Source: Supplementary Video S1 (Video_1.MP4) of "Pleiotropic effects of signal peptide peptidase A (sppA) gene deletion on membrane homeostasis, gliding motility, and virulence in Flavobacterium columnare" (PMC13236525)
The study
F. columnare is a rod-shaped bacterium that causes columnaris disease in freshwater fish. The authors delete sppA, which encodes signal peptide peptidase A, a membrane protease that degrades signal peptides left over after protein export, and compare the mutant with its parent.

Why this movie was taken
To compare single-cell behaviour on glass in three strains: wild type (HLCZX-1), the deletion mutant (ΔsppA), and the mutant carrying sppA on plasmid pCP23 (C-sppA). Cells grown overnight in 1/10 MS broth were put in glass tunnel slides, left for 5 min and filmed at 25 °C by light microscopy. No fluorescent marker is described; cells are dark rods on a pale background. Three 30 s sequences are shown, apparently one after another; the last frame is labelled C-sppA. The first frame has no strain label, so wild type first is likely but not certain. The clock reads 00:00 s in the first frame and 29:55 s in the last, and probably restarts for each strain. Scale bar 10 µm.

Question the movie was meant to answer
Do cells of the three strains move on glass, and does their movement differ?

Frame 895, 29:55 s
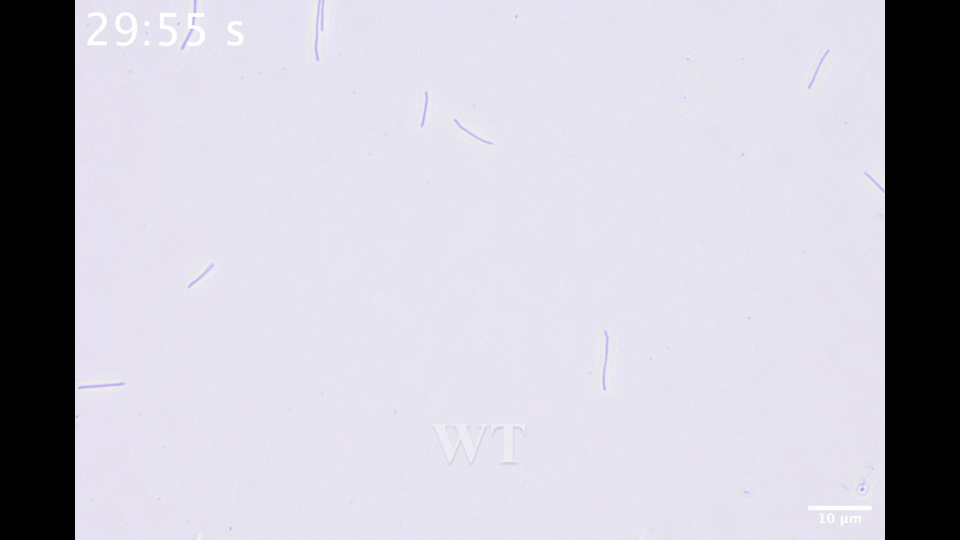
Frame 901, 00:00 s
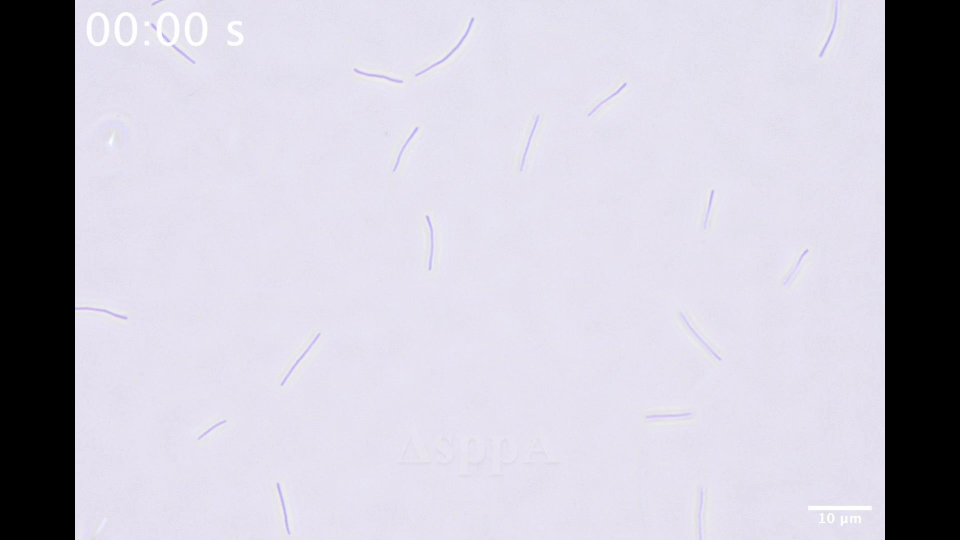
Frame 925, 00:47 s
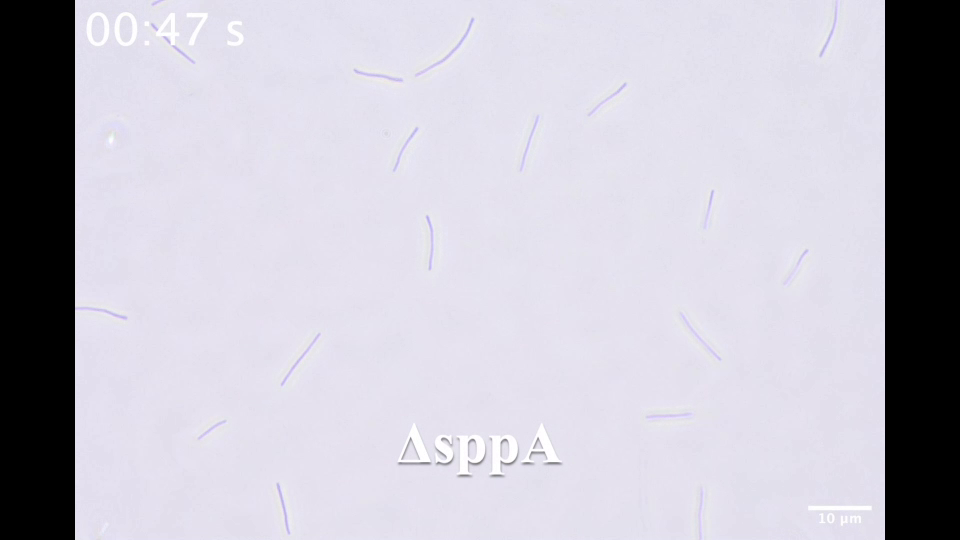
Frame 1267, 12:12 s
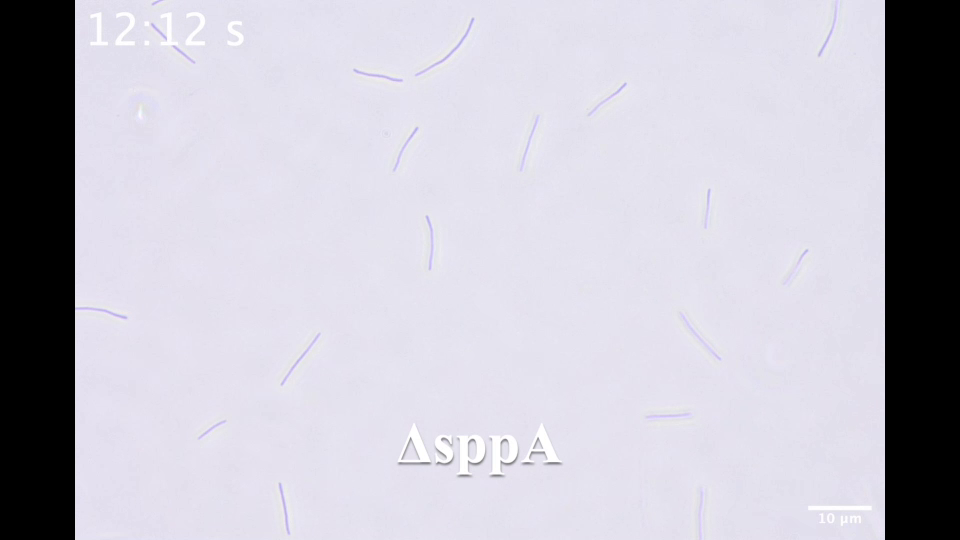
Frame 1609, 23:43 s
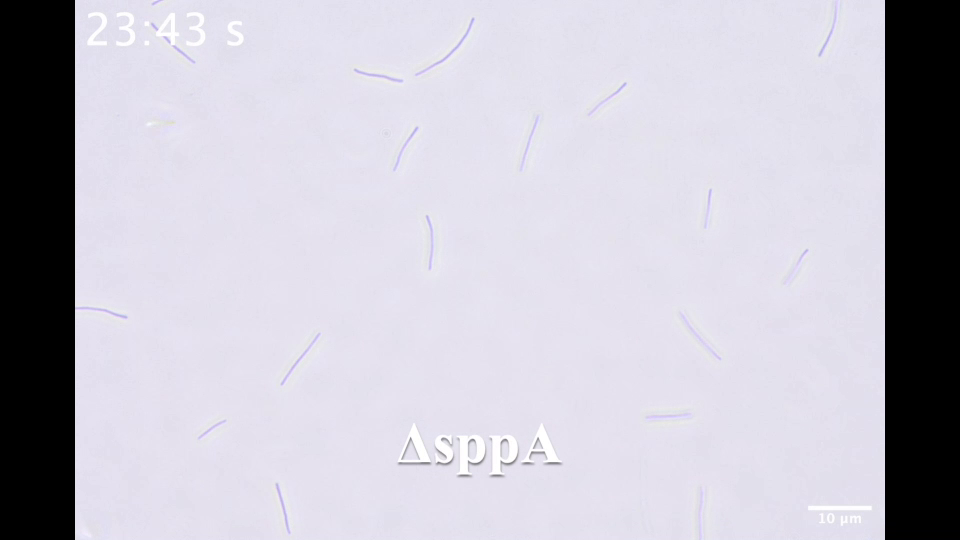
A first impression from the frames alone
Losing SppA separates adhesion from propulsion: rods are held firmly along their length but none glides, and plasmid sppA restores gliding. Frames: every ΔsppA rod keeps its place and heading for about 30 s, while WT and C-sppA rods travel many µm. A suspended cell drifts and turns, so the medium is not jammed. The mutant rods barely jiggle. Established: Flavobacterium gliding needs T9SS-exported mobile adhesins and a proton-powered motor. Inference: firm, whole-body grip without motion looks more like adhesins that are present but unpowered or jammed than like a complete loss of surface adhesins. A housekeeping signal-peptide protease would then act on the motor or on adhesin mobility, for example through uncleared peptides in the membrane holding GldL/GldM. Dead or de-energised cells, or a different adhesin, could look the same.

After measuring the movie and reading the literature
Bacteria without SppA stick but do not glide
In the one field filmed, 0 of 16 measurable fish-pathogen cells lacking the signal-peptide protease SppA glided in 30 s, while all tracked normal and complemented cells did; the paper already reports this loss of gliding, and what holds the mutant cells to the glass is untested.

What would decide the mechanism cannot be tested here: there is no adhesin label, secretion assay, membrane-potential or viability measurement of the filmed cells, and only one field per strain.

Flavobacterium columnare glides by driving adhesins, exported by the type IX secretion system, along its surface with a proton-powered motor. The first reader saw cells lacking the signal-peptide protease SppA lying still on glass, and argued from their grip that adhesins were present but undriven.

The stillness is real. None of 16 measurable mutant rods glided in 30 s; the median net shift was 0.115 µm and the largest 0.60 µm. All 9 wild-type and 11 complemented tracks moved at least 7.7 µm, along their axes and in scattered directions. Without tracking, 16 mutant rods survive a 30 s median image and none of the other two strains do; over 10 s a few normal rods also leave remnants, so normal cells can rest briefly. The mutant film is not frozen or drifting.

The grip is less uniform than described. Three of 16 rods clearly pivot about one end, a fourth weakly, and several fade out of focus towards one end. The other 12 sway little, which shows restraint but not contact along the whole rod.

The paper reports the core result and plots these sequences in Figure 4, with white mutant rods. Colonies agree and are rescued. It does not discuss that mutant rods stay on the glass, and suggests instead that adhesin export fails, with biofilm almost absent.

The attached, non-gliding state is known. In F. johnsoniae, GldL-E59A cells keep surface SprB and adherence but do not glide, while mutants unable to export SprB do not adhere. That makes the first reader's idea reasonable, but those cells were washed, the passage on these slides mentions no wash, the species differs, and resting for 30 s can be non-specific. A B. subtilis sppA mutant has no secretion defect (abstract), and an F. columnare strain with a point change in this protease still glides, so neither mechanism follows simply.

My reading: in this field gliding is lost, and complementation points to sppA, with the reservations that complemented cells carry about six times normal sppA transcript and I found no empty-plasmid control. Impaired export with other sticking is somewhat more likely than an unpowered motor; neither is shown. Labelling SprB-like adhesins on live, washed mutant cells would decide.

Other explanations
Main cause of the mutant's state in this field:
1) Impaired T9SS/adhesin export with residual, other or non-specific sticking, 0.45. For: biofilm loss; the authors' own suggestion; 3-4 of 16 rods held near one end. Against: F. johnsoniae ΔgldL, ΔgldM and GldL-E49A do not adhere to glass. That assay washed off floating cells; the passage on these tunnel slides mentions no wash, and the species differs.
2) Adhesins on the surface but motor or track not working (the first reader's), 0.2. For: GldL-E59A is adherent with static SprB; CCCP blocks displacement; about 12 of 16 rods barely sway. Against: no adhesin measured; biofilm nearly absent; pivoting rods.
3) Dead or de-energised cells, 0.15. For: slower growth (doubling 19.8 against 13.9 h) and lower final density. Against: the culture grows, forms colonies and kills fish; C-sppA also grows poorly early yet glides. Nothing was measured on the filmed cells.
4) Sticky slide or chosen field, 0.1. For: one field. Against: compact agar colonies.
5) Other, 0.1.
Video artefact (frozen frames, splice, drift): excluded.

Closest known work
Nearest apart from the source: PMC8986121 (opened in passages): F. johnsoniae GldL-E59A keeps surface SprB and adherence but SprB does not move and cells do not glide; ΔgldL, ΔgldM, GldL-E49A do not adhere; CCCP stops displacement. Same: rods on glass that do not glide. Differs: defined motor residue, adhesin labelled, floating cells washed off; here a protease deletion with nothing labelled. Left as new: only that a signal-peptide protease deletion gives an outwardly similar state, and that gene-to-phenotype link is in the source.
PMC13236525 (opened): source; same frames.
PMC8444969 (opened in passages): abstract and text say mutants lacking motility and T9SS secretion make no biofilm, and cite non-motile but secretion-competent GldJ truncations.
PMC5682007 (opened in passages): F. psychrophilum gldD/gldG mutants lose spreading, adhesion to polystyrene and biofilm.
PMC5879114 (opened in passages): F. columnare rough colony type shows only occasional movements.
PMC8622145 (opened): F. columnare Fc1723 carries protease IV Ala470Asp among 16 SNPs, still glides, makes less biofilm.
PMC7568657 (abstract only): B. subtilis sppA mutant without a secretion defect, which speaks against export failure as a general result of losing SppA.

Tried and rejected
Frozen frames, splice, drift: rejected (live suspended cell). Flow carrying WT and C-sppA rods: rejected. Large centroid shifts of three ΔsppA rods: segmentation of defocused rods. Higher rod count as stronger adhesion: rejected, one field each, unmatched. Whole-length grip as evidence for a motor fault: rejected, 3 of 16 rods clearly pivot and a fourth weakly. 'Normal rods never rest': rejected, WT and C-sppA leave remnants in 10 s medians.
Failed analyses, not used: a check (memory), a check (no output), registration in a check (NaN), ring control in a check. Registration as a positive control worked for two rods over 1.5 s, read slow (0.9-1.0 px) for WT (171,275), which starts slowly, and was uneven for a C-sppA rod (0.6, 2.5, 9.5 px); WT and C-sppA speeds therefore come from tracks and the strain contrast also from a check.

